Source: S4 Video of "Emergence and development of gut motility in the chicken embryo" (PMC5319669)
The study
The authors dissect the lower digestive tract from chicken embryos between embryonic days E5 and E9, film it outside the embryo, and describe any wall movements by their pattern, speed, frequency and amplitude in each gut segment.

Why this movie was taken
It is the E7 example in a series of untreated guts filmed at successive ages. The gut was freed of mesentery, straightened and kept in DMEM culture medium at 37.5°C; recordings began after 30 min of warming. E7 guts were usually laid on a porous membrane, though some were pinned under flowing medium; which was used here is not stated. Single greyscale panel, stereomicroscope, no fluorescent marker. The dissected tract runs from hindgut to duodenum and includes the caeca, ileum, umbilicus region and jejunum; the frames do not label these or say which end is which. 450 frames, 4 s apart, printed clock 00:00 to 29:56 min:sec. Scale bar 1000 µm.

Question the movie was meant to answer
Does the E7 gut wall move, and if so, in which regions, where does movement start, does it travel and in which direction, and how regular is it?

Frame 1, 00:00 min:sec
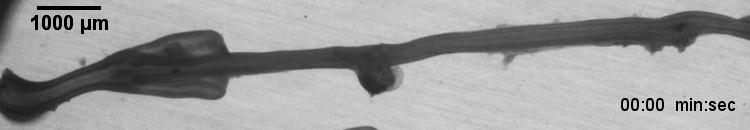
This is a chicken midgut and hindgut at E7, cut free of its mesentery, so any movement must come from the gut's own wall. The paired blind sacs flanking the tube are almost certainly the caeca. They join the gut at the ileum–hindgut boundary and their tips point rostrally along the ileum, so the hindgut is the short, flared segment beyond their bases. The ileum runs from the caeca to a dark knob, probably the yolk-stalk remnant at the umbilicus, and the jejunum continues beyond it toward the duodenum.

The wall is an epithelial tube wrapped in mesenchyme, in which, from other work, circular smooth muscle has recently differentiated. Neural crest cells are still completing their colonization of the hindgut, and motility at this age is known to be myogenic: calcium waves are thought to spread between coupled muscle cells, and each wave tightens a ring of wall. The recording tests where such rings start, which way they travel and how regularly they recur.

For now, the tube shows no deep ring-like constriction, and its calibre changes only gradually between segments. The slimmer ileum may simply reflect regional anatomy. A single frame cannot separate a resting wall from shallow contractions, so this serves as the baseline.

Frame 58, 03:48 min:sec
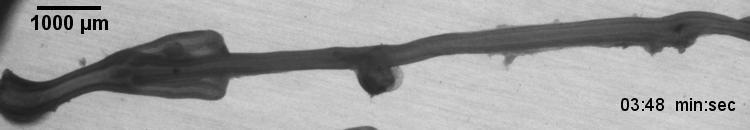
The gut is already contracting in waves, though each ring narrows the wall by only a few per cent. In the jejunum, rings of about 3–4% travel from both ends toward each other. Some start toward the duodenal end and run caudally; others come up from the ileum, cross the umbilicus and run rostrally. They meet and vanish at about 01:10 and 02:38, roughly 1.3–1.5 mm rostral of the umbilicus. Waves that cancel on meeting are expected of coupled muscle that is briefly refractory after firing, as reported for embryonic chick gut [PMC9465477].

The hindgut contracts at 01:44 and 03:20, by about 3%. Each time a very faint narrowing appears first at the base of the caeca, about 20–30 s earlier, then passes toward the cloaca. About a minute after that faint start, another ring enters the ileum and climbs toward the umbilicus at about 25 µm/s. The caecal base therefore probably launches waves both ways.

The ileal rings are weaker, about 1.4%. In other work, post-umbilical circular muscle is still undifferentiated at E7, while pre-umbilical and colonic muscle is more mature [PMC12680748], which would fit. No longitudinal shortening accompanies the waves; the longitudinal layer is reported to appear only days later.

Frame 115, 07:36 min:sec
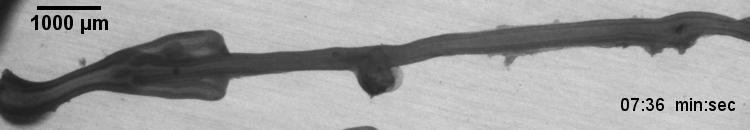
Colliding waves now show what the pale patches are: fluid in the lumen, trapped and squeezed between two approaching rings. At 05:04 a bright spindle lies by the isolated mesenteric tag, its outline slightly widened and narrower, darker wall on both sides. A wave that has crossed the umbilicus from the ileum meets one coming caudally along the jejunum, and at about 05:14 both disappear. The trapped lumen probably thins the wall locally and lets more light through until the rings relax and the fluid escapes.

A new wave then starts within the jejunum near the tag, at about 06:26, and spreads both ways. Its caudal branch meets the next ring from the ileum at 06:48, about 1.5 mm from the umbilicus. Its rostral branch meets a caudally moving ring at about 07:22, some 3.5 mm from the umbilicus. That caudal ring makes the wall dip at 06:56 beside the cluster of mesenteric remnants. Each meeting is preceded by a shrinking, brightening spindle. Waves with scattered origins and two-way spread fit myogenic conduction; they are also described at E8–E12 [PMC8874353].

The hindgut contracts almost all at once at 06:12, and from about 07:28 again, this time starting on the cloacal side and moving toward the caeca.

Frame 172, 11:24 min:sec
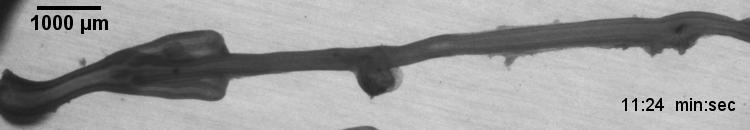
Both the ileum and the far jejunum keep sending waves into the distal jejunum, the stretch just rostral of the umbilicus. At about 09:24 a pale spindle marks fluid caught between a ring coming from the ileum and one coming caudally. The two meet and vanish at about 09:36, 1.25 mm from the umbilicus. The caudal ring began about two minutes earlier near the cluster of mesenteric remnants, where another wave starts at about 09:20 and again spreads both ways.

The pale stretch at 11:24 belongs to the next pair of rings, now closing on each other slightly nearer the umbilicus. It is therefore a second event, and its position depends on when each wave set out. Caudal waves run at about 25 µm/s, rostral ones just past the umbilicus at about 15–18 µm/s.

The ileum becomes busier: rings enter it at 08:56, 10:00 and 11:00, about a minute apart instead of roughly two. As they crowd together their speed falls from about 24 to 15–18 µm/s, perhaps because each runs into muscle still recovering from the last.

The hindgut wave that began at 07:28 reaches the caecal base by about 07:56. Two further contractions, near 09:20 and 10:24, run the other way, from the caecal base toward the cloaca. The caecal tips do not visibly contract.

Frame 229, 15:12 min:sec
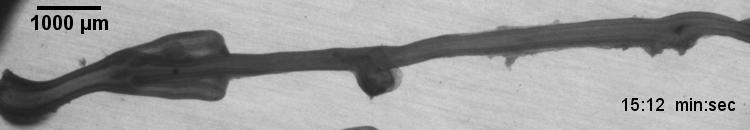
The hindgut contraction at 12:40 has a readable direction: it follows a faint narrowing at the caecal base at 12:16, reaches the caecal end of the hindgut at 12:28 and its middle at 12:44, so it runs caudally at about 45–50 µm/s. The wall narrows by about 3–4%, while the pale lumen strip darkens as the ring closes.

In the distal jejunum, rings from the ileum and from the far jejunum collide three times, at about 11:36, 13:40 and 14:56, between 1.0 and 1.7 mm from the umbilicus. Before the last two, the pale segment shortens and brightens over tens of seconds, and the tube there bulges by about 3%. The muscle is concentrating luminal fluid between two closing rings. When the rings annihilate at 13:40, a broader pale patch appears beyond the tag, as if the released fluid runs rostrally into the relaxed stretch ahead of the next caudal ring. The segments at 13:56 and 14:32 therefore do not trace a single wave; the second is fluid gathered by the next pair of rings.

Conduction through the umbilicus is not perfect. The ileal ring that set out at 12:08 fades shortly before the umbilicus, while the ones before and after it cross. A refractory patch in this weakly contractile ileum is a likely cause. No shortening accompanies any wave.

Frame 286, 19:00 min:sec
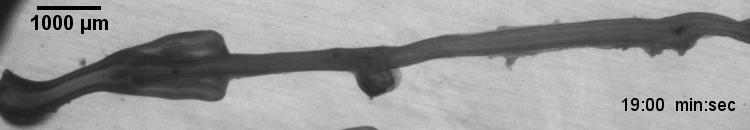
The distal jejunum hosts two more wave collisions, both unusually close to the umbilicus. The pale segment at 16:28 is fluid squeezed between a ring from the ileum and a caudally moving ring; they meet at about 16:44, 0.85 mm from the umbilicus. The segment at 17:44 precedes a second meeting at about 18:10, 0.75 mm away.

The caudal ring in that second pair did not come from the far jejunum. It started at about 17:00 just on the umbilical side of the mesenteric tag and spread both ways; its rostral branch meets an incoming caudal ring at about 18:22, some 3.8 mm from the umbilicus. Wave origins are thus not fixed to one pacemaker site: any sufficiently rested stretch seems able to start one. Modelling of embryonic gut shows that random depolarization plus a refractory period is enough to give this pattern [PMC9465477].

The hindgut fires three times in quick succession, near 15:48, 16:20 and 17:08. The first is almost simultaneous along its length, the second runs caudally, and the third runs rostrally at about 27 µm/s, so this segment can conduct in either direction.

The ileum continues to carry weak rings toward the umbilicus, now at only 11–13 µm/s. The one entering at 15:36 dies out before reaching it. The caecal tips stay still.

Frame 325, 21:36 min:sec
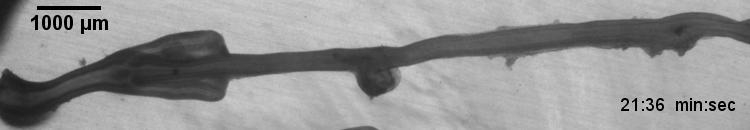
The jejunum repeats the same cycle: two waves converge, trap fluid between them and cancel. A caudal ring comes from beyond the far bend, passes the cluster of mesenteric remnants at about 19:20 and runs toward the umbilicus at about 24 µm/s. A ring from the ileum crosses the umbilicus and is in the distal jejunum by 20:24. Between them, the pale segment at 20:44 shrinks into a bright spindle by about 20:56–21:00, and the rings vanish at about 21:10, some 1.45 mm from the umbilicus.

The paler stretch beyond the tag at 21:36 is not that segment moving rostrally. It is relaxed lumen ahead of a new ring, which started about 3.6 mm from the umbilicus at 21:20 and is spreading both ways; the boundary between pale lumen and darker, contracted wall moves caudally, toward the umbilicus. Coupled circular muscle lets a wave leave its start point in both directions, with no nerve circuit needed to set polarity.

The hindgut contracts nearly all at once at 19:48. At about 20:28 a second contraction begins nearer the cloaca and ascends to the caecal end by 20:52, at about 27 µm/s, and another begins at the cloacal end at 21:36.

The ileal ring that set out at 19:20 fades before the umbilicus, so not every ileal wave contributes to a jejunal collision.

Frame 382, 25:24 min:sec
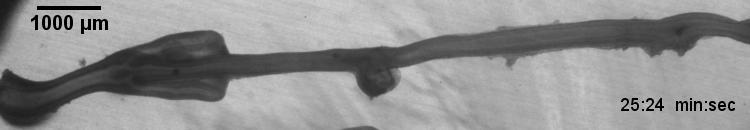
Two more pairs of waves collide in the distal jejunum, and the pale segments again mark the fluid between them. At 22:16 a long pale stretch lies on the umbilical side of the tag, bounded by a ring from the ileum and a caudal ring. It shortens to a bright spindle by 22:40 and disappears as the rings cancel at about 22:52, some 1.5 mm from the umbilicus. The fainter patch at the tag at 22:52 is probably fluid released rostrally, so it does not show a contraction travelling that way.

The next spindle forms closer to the umbilicus, around 24:08, and ends at about 24:28, 0.85 mm away. It lies nearer because the caudal ring had advanced farther before the ileal ring crossed the umbilicus. Rings reach the distal jejunum from the ileum 92–140 s apart through this stretch; the longer gaps follow ileal waves that failed at the umbilicus. The recurrence is thus real but irregular.

The hindgut contracts three times, starting on the cloacal side near 21:36, 23:28 and 24:04. Each time the ring climbs toward the caeca at about 22–31 µm/s, against the direction of normal expulsion. In older intact hindguts, waves are reported to run only toward the cloaca [PMC10245550], so youth or the cut end may allow the reversal.

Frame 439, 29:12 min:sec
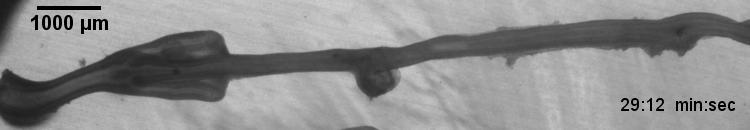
The jejunum's waves now come in closer succession from its far end. Rings start at or beyond the cluster of mesenteric remnants near 25:00, 25:52 and 26:36 and run caudally one behind another. The first two meet rings from the ileum at about 26:44 and 28:08, both about 1.4–1.5 mm from the umbilicus; the third is closing on another at 29:12. Fluid caught between each pair gives the segments at 27:56 and 29:12. The pale patch beyond the tag around 26:40 is different: it is relaxed lumen lying between two successive caudal rings.

The spacing of collisions is set by the ileal waves, which now cross the umbilicus every 92–96 s, nearly regular for the first time. The ileum itself conducts slowly, at about 13 µm/s. Another wave from beyond the far bend enters the jejunum at about 28:40, and a further one starts near the tag at about 28:56, so origins remain scattered.

The hindgut contracts near 26:40 and 28:36. Both contractions are almost simultaneous along its length, with the caecal end only seconds ahead. Each narrows the wall by about 3% and then relaxes over tens of seconds. The caecal tips remain still, which fits other work in which circular muscle appears there only from E8.5 [PMC12680748].

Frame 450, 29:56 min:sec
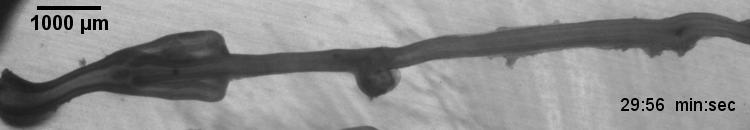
The hindgut begins another contraction just as the recording ends. Its cloacal end darkens between 29:44 and 29:48, and by 29:56 the darkening and narrowing have spread about 0.9 mm toward the caeca. That is much faster than a typical ring elsewhere in this gut, so the cloacal portion probably contracts almost as a unit before a slower ring ascends, as in earlier rostral hindgut waves. The start may lie at or beyond the cut end, and the last few frames cannot show how far it goes.

In the distal jejunum, the pale segment weakens by 29:20 and vanishes at about 29:28 without travelling. It vanishes because two rings, one from the ileum and one from the jejunum, meet there, about 1.1 mm from the umbilicus, and cancel. A second meeting follows at about 29:32, some 3.4 mm from the umbilicus, between a caudal ring and the rostral branch of a wave that began near the tag.

The ileum still carries a weak ring toward the umbilicus. The caecal tips do not move. Each segment with circular muscle is therefore active to the end, with strength differing by region and no fixed direction shared by the whole gut.

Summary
The E7 gut is active along nearly its whole length, through shallow waves of circular-muscle contraction. The hindgut contracts about 18 times in 30 minutes, narrowing by about 3–4%. The ileum carries about 20 weaker rings, about 1.4%, all running rostrally from near the caecal base. Most cross the umbilicus into the distal jejunum. There they meet rings of about 3–4.5% running caudally, and both vanish. This happens 16 times, roughly 0.75–1.9 mm rostral of the umbilicus. Fluid trapped between each closing pair forms a spindle that shortens, brightens and slightly bulges, then disappears when the rings cancel. Adjacent medium does not brighten with it, so these pale segments are not optical streaks.

In other work such waves are myogenic and depend on gap junctions and L-type calcium channels; this movie reports neither calcium nor nerves. The regional strengths fit reports that at E7 colonic and pre-umbilical circular muscle is differentiated, post-umbilical muscle is not, and caecal tips lack it [PMC12680748]. The caecal tips show no contraction. No shortening accompanies the waves; over the half hour the stretch from umbilicus to tag slowly lengthens by about 4%.

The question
The wall moves in the hindgut, ileum and jejunum, and the movement travels. Ileal waves run rostrally, slowing from about 24 to 11–14 µm/s while their interval shortens from about two minutes to 1–1.75 minutes. Jejunal waves start at or beyond the far bend or at changing internal sites, and spread both ways from the internal ones; caudal branches run at about 24 µm/s. Hindgut contractions have no single direction: six run caudally from the caecal base, seven start at the cloacal side and run rostrally, and five are nearly simultaneous. Rhythm is irregular: hindgut intervals range from about 0.5 to 3 minutes, and waves entering the distal jejunum from the ileum come 84–180 s apart.

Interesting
1. Opposing waves meet and annihilate repeatedly in the distal jejunum, trapping fluid. At this age motility may thus mix and locally stretch the gut more than it propels. Confidence is high for the collisions, moderate for fluid as the cause of the brightening. Inject dye into the lumen, or open the tube so that fluid cannot be trapped.

2. Ileal waves slow as they become more frequent, and about three of twenty die before the umbilicus. Incomplete recovery of immature muscle could explain both. Confidence is moderate; cooling or fatigue could also slow them. Pace the ileum at set intervals and measure speed and block at the umbilicus.

3. Hindgut waves run toward the cloaca in several early contractions, but no clearly caudal one is seen after about 17 minutes. The cut cloacal end may have become the leading start site. Confidence is moderate for the change, low for the cause. Compare guts with the cloaca left attached, and re-cut at different levels.

